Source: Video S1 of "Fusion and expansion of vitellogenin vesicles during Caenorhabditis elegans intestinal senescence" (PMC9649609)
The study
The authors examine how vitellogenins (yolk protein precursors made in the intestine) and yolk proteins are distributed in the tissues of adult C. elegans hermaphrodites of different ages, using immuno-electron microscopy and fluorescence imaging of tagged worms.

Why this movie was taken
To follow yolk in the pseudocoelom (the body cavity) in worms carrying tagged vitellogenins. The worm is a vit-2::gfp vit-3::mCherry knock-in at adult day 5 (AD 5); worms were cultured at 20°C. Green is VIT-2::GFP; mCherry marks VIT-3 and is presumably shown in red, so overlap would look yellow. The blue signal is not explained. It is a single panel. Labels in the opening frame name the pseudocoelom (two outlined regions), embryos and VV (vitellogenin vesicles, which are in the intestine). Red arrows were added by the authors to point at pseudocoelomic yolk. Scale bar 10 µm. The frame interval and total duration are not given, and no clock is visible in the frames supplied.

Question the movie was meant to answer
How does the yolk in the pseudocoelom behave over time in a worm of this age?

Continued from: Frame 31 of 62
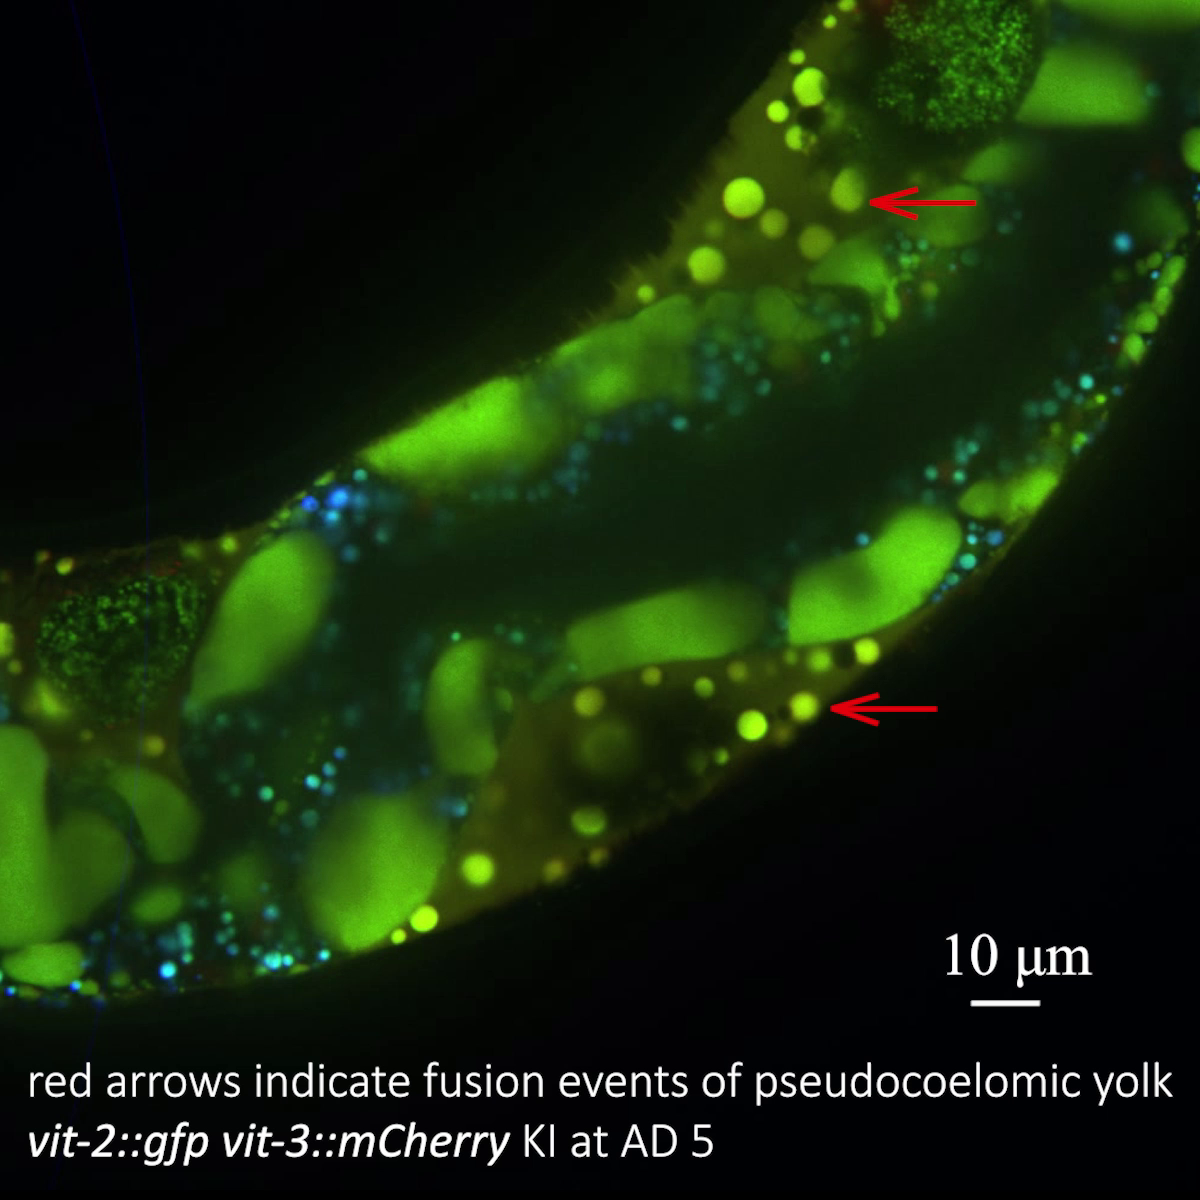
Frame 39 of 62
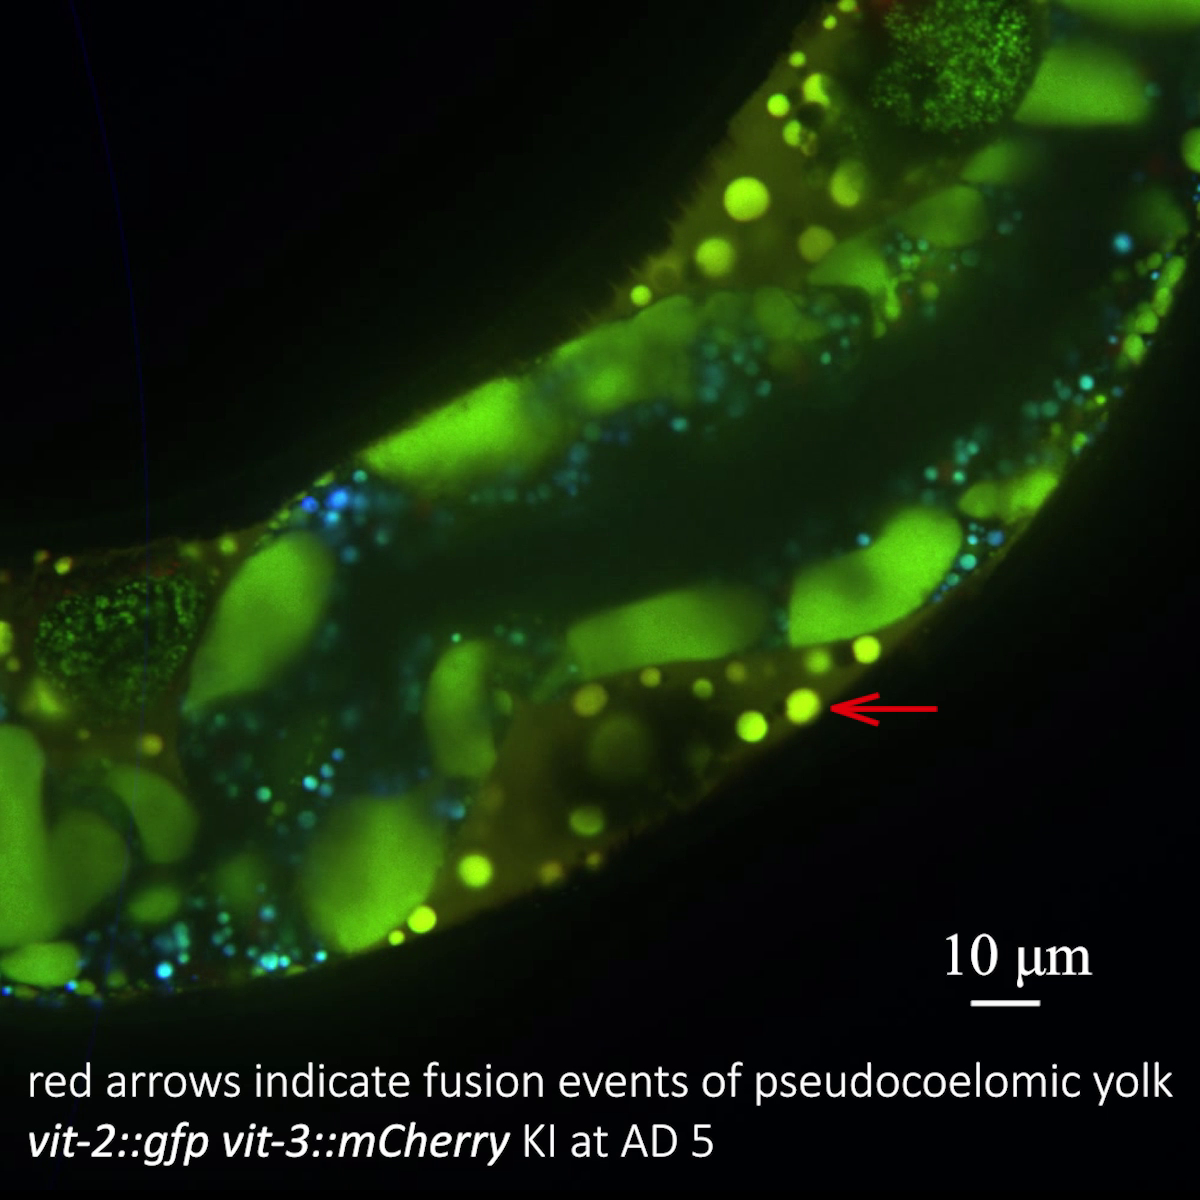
The yolk droplets resume coalescing after the quiet spell, with two fusions caught late in this interval. In the lower pocket, the arrowed droplet holds at about 3.7 µm, lengthens to nearly 5 by 4 µm toward its dim neighbour, then ends at about 4.6 µm and still slightly oval, with the neighbour gone. In the upper pocket, a dimmer droplet of about 3.6 µm joins the largest one. At contact, VIT-3::mCherry still bulges toward the small droplet's place while VIT-2::GFP already fills a smoother oval, so the two labels were recorded moments apart during the merger. The large droplet grows from about 5.5 to 6.0 µm, the size expected from adding the two volumes. Surface tension is probably still rounding the lower product.

The merged droplet beside the embryo, steady until now, abruptly shrinks to a crescent of about 4 µm lying against its dark body. No neighbour grows to match, so most of it probably slid out of focus. The pointed yolk body near the gut now shows an internal boundary, strengthening the case for two overlapping or touching droplets. In the lower pocket, a dark body lies between two unfused droplets beside the large gut vesicle and may keep them apart; at the opposite tip, only a gap of about 1 µm separates the pair. The intestinal vitellogenin vesicles stay unchanged, so droplet growth again appears to redistribute yolk already in the cavity.

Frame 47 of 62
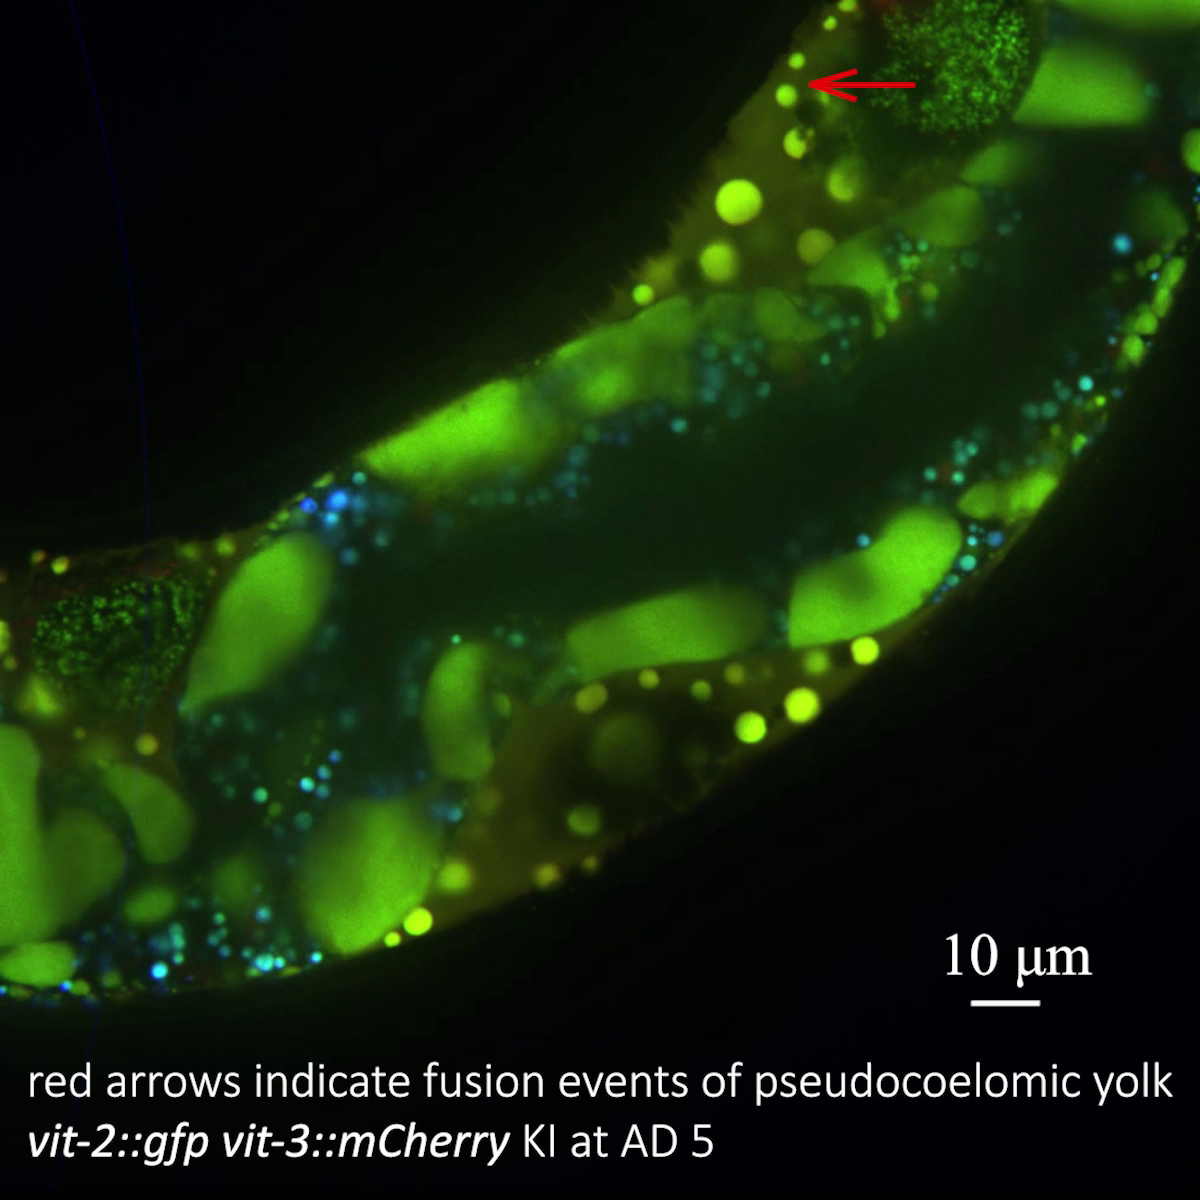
The droplet that fused in the lower pocket now finishes relaxing: it goes from slightly oval to nearly round while staying about 4.7 µm across. This supports surface tension acting on fluid yolk, with no further gain in volume needed to explain the change.

In the upper pocket, the crescent beside the embryo dwindles to a thin strip on the far side of its dark body early in the interval. The droplet below then grows abruptly from about 2.9 to 3.2 µm and keeps that size, now curving around a second, smaller dark body that had a thin rim of yolk. It has probably merged with that rim. This gain is far too small to hold the lost crescent, most of which probably left focus. The droplets at the new arrow have closed from about 7 to 5.4 µm between centres but remain separate, so no fusion has happened there yet.

Near the lower pocket's tip, a bright droplet abruptly shifts about 2.5 µm toward the gut and dims in the last step. No neighbour grows, so it probably moved out of focus, showing that droplets are mobile in the cavity fluid. The unfused pair at the tip persists, and the intestinal vitellogenin vesicles keep their form.

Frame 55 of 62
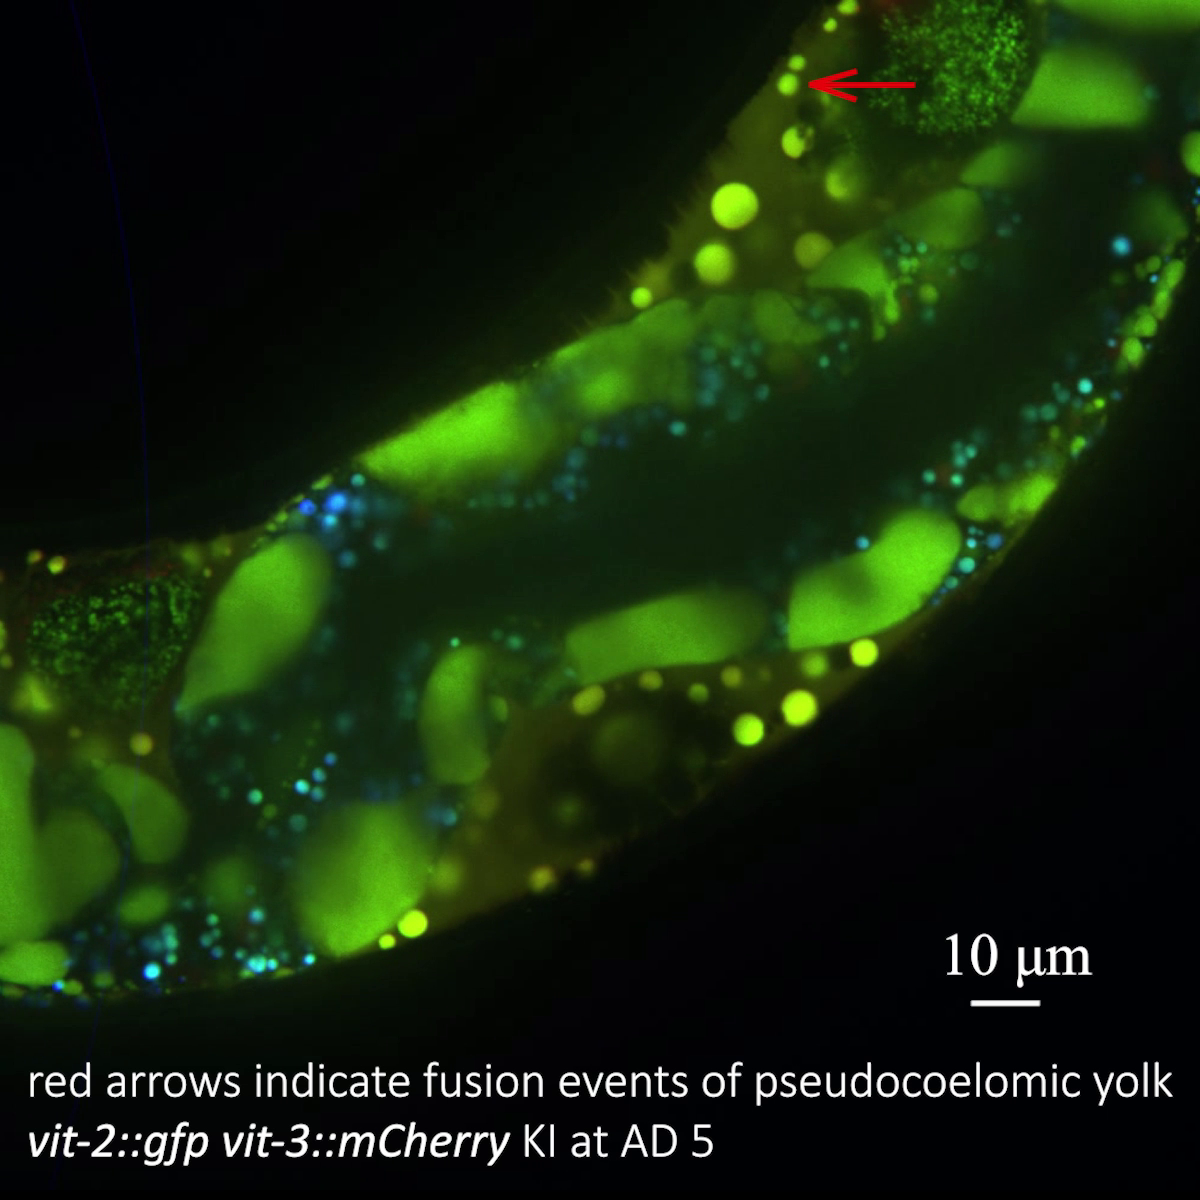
Two yolk droplets at the arrow are coming together in the upper pocket, but they have not yet fused. The larger, a little under 3 µm across, moves toward its 2 µm neighbour, so their centres close from about 5.4 to 3.5 µm. Nearly all of this approach is over by mid-interval; the pair then waits with a gap of about 1 µm. The larger moves against the slight shift of the surrounding droplets, so it is probably carried by local flow or crowding in the cavity rather than by movement of the worm. The stall while still nearly round is expected if a layer of fluid or a surface coat keeps them apart.

Near the lower pocket's tip, two droplets fade and blur without any neighbour growing, so they probably left focus, as the shifted droplet did earlier. The pair at the tip still does not fuse. The merged droplets still in view keep their size and shape, again suggesting that fusion is lasting, and the intestinal vitellogenin vesicles shift by less than 1 µm without changing shape.

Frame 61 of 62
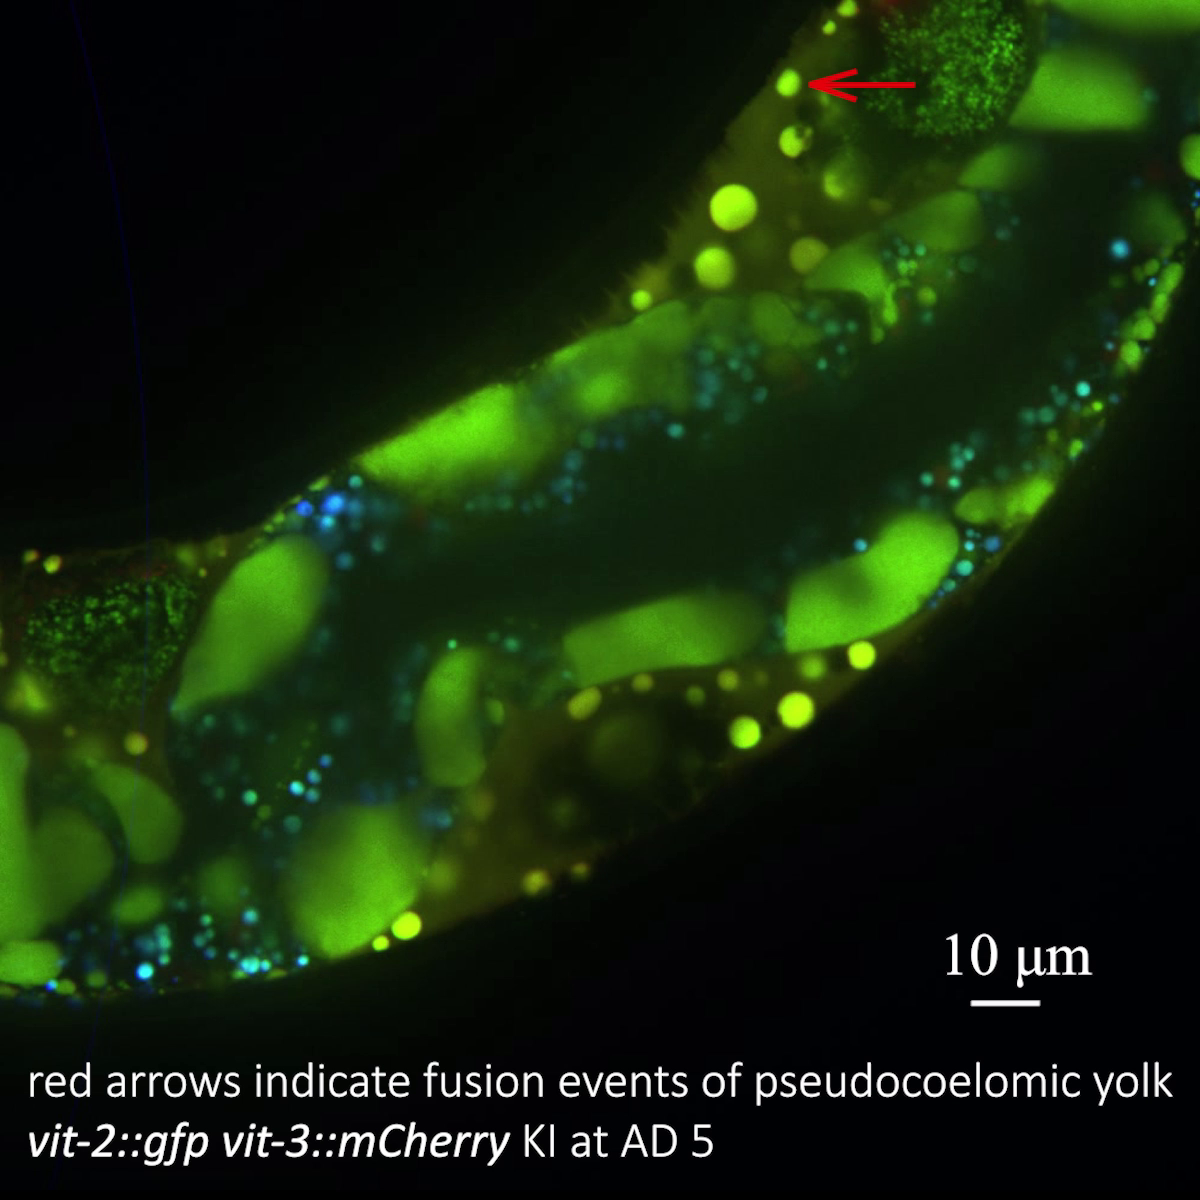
The arrowed yolk droplets in the upper pocket now fuse, completing the approach seen earlier. They are still separate at the start of the interval and become a single tilted body about 4.5 by 2.6 µm at the next change of image. This body then shortens to about 3.7 by 2.9 µm, so it is rounding but still oval at the end. Pooling droplets of roughly 2.8 and 2 µm predicts about 3.1 µm, close to the product's equivalent diameter of 3.3 µm, so their combined volume accounts for it. Joining is abrupt but rounding is gradual, as expected if a thin film or surface coat gives way and surface tension then reshapes viscous yolk. Without a frame interval, that viscosity cannot be estimated.

The larger droplets keep their size, and the pair at the lower pocket's tip still stays apart, shifting by under 1 µm along with the adjacent gut. The intestinal vitellogenin vesicles and embryo granules do not visibly change. At this age, pseudocoelomic yolk therefore behaves as a mobile fluid pool that coarsens by intermittent fusion, with no clear splitting seen.

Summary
The intestine makes vitellogenins and, from other work, secretes them into the pseudocoelom for uptake by oocytes (PMC6736625). In this day 5 adult, the cavity holds diffuse yolk plus droplets carrying VIT-2::GFP and VIT-3::mCherry. These droplets drift and intermittently fuse. Times are frame numbers because the frame interval is unknown; the 62 frames hold 31 distinct images, each shown twice.

Small neighbours along the lower pocket's body wall merge by frame 9, as does a pair at its end beside the large gut vesicle. A droplet beside the embryo fuses at frames 23–25. After a quiet spell, two fusions are caught at frame 37: an arrowed one in the lower pocket, whose product is nearly round by frame 47, and an unmarked one that enlarges the largest upper droplet from about 5.5 to 6.0 µm. A final pair approaches by frame 51, waits, and is one body by frame 57, still slightly oval at frame 61. The droplet that ends largest grows from about 4 to 6.4 µm overall, though part of this may be focus.

Surface tension on fluid yolk probably drives the rounding, while dark bodies beside some droplets keep them flattened. The embryo-side product shrinks from view at frames 39–43, probably by leaving focus, so its later persistence is unknown. Intestinal vitellogenin vesicles barely change, giving no sign that secretion feeds the growth.

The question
The movie clearly answers the qualitative question: pseudocoelomic yolk is mobile and fluid-like, and its droplets coalesce into fewer, larger ones. The best evidence is frames 55–61, where two separate droplets become one lengthened body of roughly their combined volume that then shortens. At frames 23 and 37, VIT-2::GFP and VIT-3::mCherry show slightly different stages of the same merger, catching the joining itself. Frames 1–9 add support. Other losses and size changes are uncertain: several droplets blur in place or drop out of focus.

The answer is otherwise partial. Fusion rate and viscosity cannot be measured without a time scale. One worm of one age cannot show whether ageing changes the behaviour, and the movie does not show the yolk's eventual fate.

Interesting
1. Yolk composition may differ between compartments. The displayed mCherry-to-GFP ratio is about 0.6–0.8 in the cavity's droplets and fluid, against about 0.4–0.5 in most well-resolved vitellogenin vesicles and the embryos (frame 31). The paper's other movie, with mCherry on VIT-6 instead, shows a similar or stronger cavity bias, so a property of the tags or yolk processing is at least as likely as sorting of VIT-3. Confidence is moderate for the pattern and low for sorting. Swapping the tags and immunogold labelling would test it.

2. Dark, round bodies exclude both vitellogenins and indent nearby droplets from the first frame; at frame 43 one droplet comes to curve around such a body. They may be a separate lipid phase, or cells or vacuoles. Confidence is high that they exclude label and low on identity. Neutral-lipid dyes, membrane markers and correlative electron microscopy would distinguish these.

3. Closeness does not guarantee fusion. The pair at the lower pocket's tip stays about 1 µm apart from frame 1 to frame 61, and a dark body sits between two unfused droplets beside the gut vesicle. The tip pair may simply never touch; elsewhere a surface coat, fluid film or depth offset could separate neighbours. Confidence is high for the persistence and low for the cause. Fast z-stacks, electron microscopy of the interface and micromanipulating isolated droplets would help.

